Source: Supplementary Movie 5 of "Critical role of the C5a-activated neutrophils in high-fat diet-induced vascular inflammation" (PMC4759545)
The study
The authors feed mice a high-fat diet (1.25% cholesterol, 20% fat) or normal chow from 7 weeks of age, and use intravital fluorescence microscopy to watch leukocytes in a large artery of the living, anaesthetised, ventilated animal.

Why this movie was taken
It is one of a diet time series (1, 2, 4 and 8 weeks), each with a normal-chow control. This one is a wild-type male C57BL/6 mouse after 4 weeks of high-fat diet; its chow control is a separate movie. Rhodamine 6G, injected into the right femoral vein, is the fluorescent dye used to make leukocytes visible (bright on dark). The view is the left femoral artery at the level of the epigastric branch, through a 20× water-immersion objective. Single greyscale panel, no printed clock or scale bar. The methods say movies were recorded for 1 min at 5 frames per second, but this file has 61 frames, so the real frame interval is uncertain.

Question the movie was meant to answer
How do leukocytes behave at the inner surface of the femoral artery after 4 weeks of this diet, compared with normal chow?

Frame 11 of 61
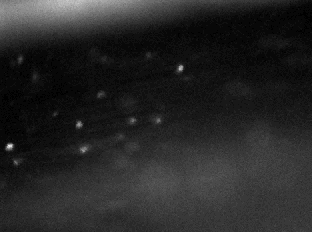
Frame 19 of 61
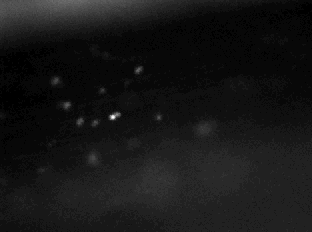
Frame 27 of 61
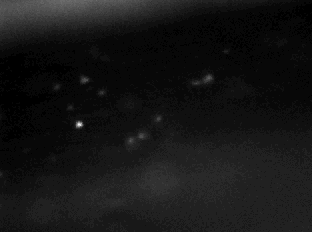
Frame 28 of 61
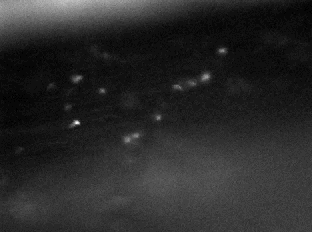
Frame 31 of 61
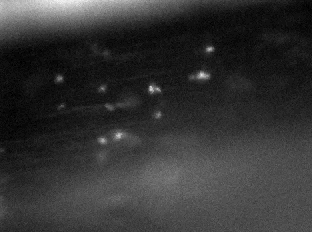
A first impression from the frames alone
Successive slow rollers on one lane are lost at nearly the same spot. Frames: one leukocyte creeps along this lane from frame 1, reaches the patch in frame 11 and is absent by 13. The former pair's leader follows the lane, is faint there in 23 and absent by 25. The bright roller reaches it in 28 and is absent by 30. The surviving leader of the lower bright pair reaches it in 44 and is absent in 45. Another compact cell is last clear near it in 19. Two cells on adjacent lanes make long moves across the same axial level (frames 4 to 5 and 33 to 35). The notes treat these as separate random bond failures. Inference: the wall may change locally there, with less selectin or chemokine, a cell border, or higher shear near the epigastric branch. A local focus or wall-height step could also hide cells. One counterexample limits the claim: a cell on the lane above creeps past this level in frames 45 to 54.

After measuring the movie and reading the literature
Rolling white cells let go at one spot
In an artery of one living mouse on a fatty diet, all five white blood cells tracked creeping along one path stopped creeping within about two pixels of the same point, and in a second mouse five of five cells on one path stopped within a cell's width or so of a point of their own; why they let go there was not tested.

The cause of what follows could not be tested: there is no focus stack, receptor label or flow map. The pattern itself can be.

Rolling leukocytes are usually pictured as letting go whenever their last bonds happen to fail. In this femoral artery after four weeks of high-fat diet, one lane does not fit. Five of five tracked slow rollers creep along it, entering at different places and times, and all end at x=75-76, y=122-124, in frames 12, 20, 23, 28 and 44. The spread is one to two pixels; a cell is about eight across. Random loss along each cell's own path would spread the ends over about 50 px. A scan of the whole field finds no chance cluster as tight (p=0.0002 within 3 px). At 8 px the result is not significant (p=0.086), and the other 35 of 40 losses form no second cluster. So this is one special spot, not a rule for the vessel.

Were the cells released or only hidden? Bright cells vanish in one frame without blurring first. The two faintest look slightly larger at the end, which would fit defocus. Yet those same two have a candidate match about 42-47 px downstream, appearing as they dim and then creeping again. Their identity is inferred. The three brighter cells have no visible match. A sixth, faint cell either hops or speeds up past the point, and two fast cells cross just above the lane. A general streak test gave no specific support.

In a second mouse, given C5a, five of five cells on one lane stop creeping at x=201-206, and three have a match 20-29 px downstream in the next frame. This lane was noticed by eye; the blind scan did not flag it, and other cells are nearby at some releases. Three further movies show no shared end but have few events. The chow control has no rollers, so absence there says nothing.

The first reader's observation is therefore confirmed, with corrected frames. Its claim of a local wall change is partly supported: a fixed release site is the best reading, while patch edge, wall relief, local shear and branch flow remain open.

The source text, supplement and all three figures that show this imaging (Figs 1-3) count adherent and rolling cells and give no release positions. The nearest work I opened shows cells detaching from printed P-selectin edges and reattaching downstream in a flow chamber. What is left as new is a shared release point in a living artery, on one lane in each of two mice.

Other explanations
1. Random bond failure (under 3% for the main lane): predicts ends spread over about 50 px; observed 1 px, and the field scan rejects it at small radii. It remains adequate for the other 35 losses.
2. Focus edge or wall step that hides cells (about 12%): predicts gradual blur and slow motion beyond. For: the two faintest cells look larger at the end (3.7 and 4.1 px), and the sixth faint cell may move on. Against: one-frame loss of bright cells, and creeping cells visible beyond the point. A z-stack would decide and does not exist.
3. Opaque tissue above the vessel (under 5%): nothing static at (75,123) in the median image.
4. Drift, detection or display scaling (under 3%): brightness flickers, but held cells stay visible and drift is about 1 px.
5. Local flow feature such as the epigastric branch (about 20%, a sub-case of the best explanation): no branch mouth is visible and streaks continue along the lane; flow was not measured.
6. Knocks from other cells (under 5% in the main movie): no other cell seen at the point at the losses. S13 is less clean: other cells are close to the release in frames 12-14 and 56.
7. Braking before release as a rule: not supported in S5 (4.25 against 4.5 px/frame, p=1.0); the S13 lane does slow.

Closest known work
PMC3110418 (opened at passages), the nearest: HL60 cells on printed P-selectin lines roll along an edge, detach from it and reattach downstream. Same: release at a place set by the surface, then recapture. Differs: artificial pattern, cultured cells, flow chamber. Left as new: a shared release point in a living artery, on one lane in each of two mice, with no proof that a receptor edge is the cause.
PMC7548125 (opened at passages): endothelial CD44-spectrin organisation clusters selectins and supports rolling. Passages seen report no fixed release sites.
PMC3098847 (opening only): intravital imaging of mouse femoral artery by similar means; release positions not seen in what I read.
PMC4928115 (opening only): tether breaks give forward microjumps in vitro, not tied to a wall position.
PMC10503216 (opening only) and PMC9715433 (opening only): hot spots for diapedesis or transmigration, not release.

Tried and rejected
Streak test: loss frames rank 7th to 34th of 61, so streaks are not specific evidence.
One oblique line of losses across all lanes: 11 ends in an 8 px band, null mean 8.4, maximum 13, p=0.03 with many slopes tried; not claimed.
Cluster scan at 8 px radius: p=0.086, not significant.
Second cluster in S5: none (2 observed, null 2.6); upper lane borderline (p=0.05).
Braking before release in S5: no difference.
Blind clustering in other movies: nothing significant, S13 included. Kymographs of S10, S16 and S7 show no convincing shared end.
My earlier statement that nothing continues beyond the point was wrong for the two faint cells and is corrected here from a check.
Not possible with these files: focus stack, receptor labels, flow measurement, real frame interval.

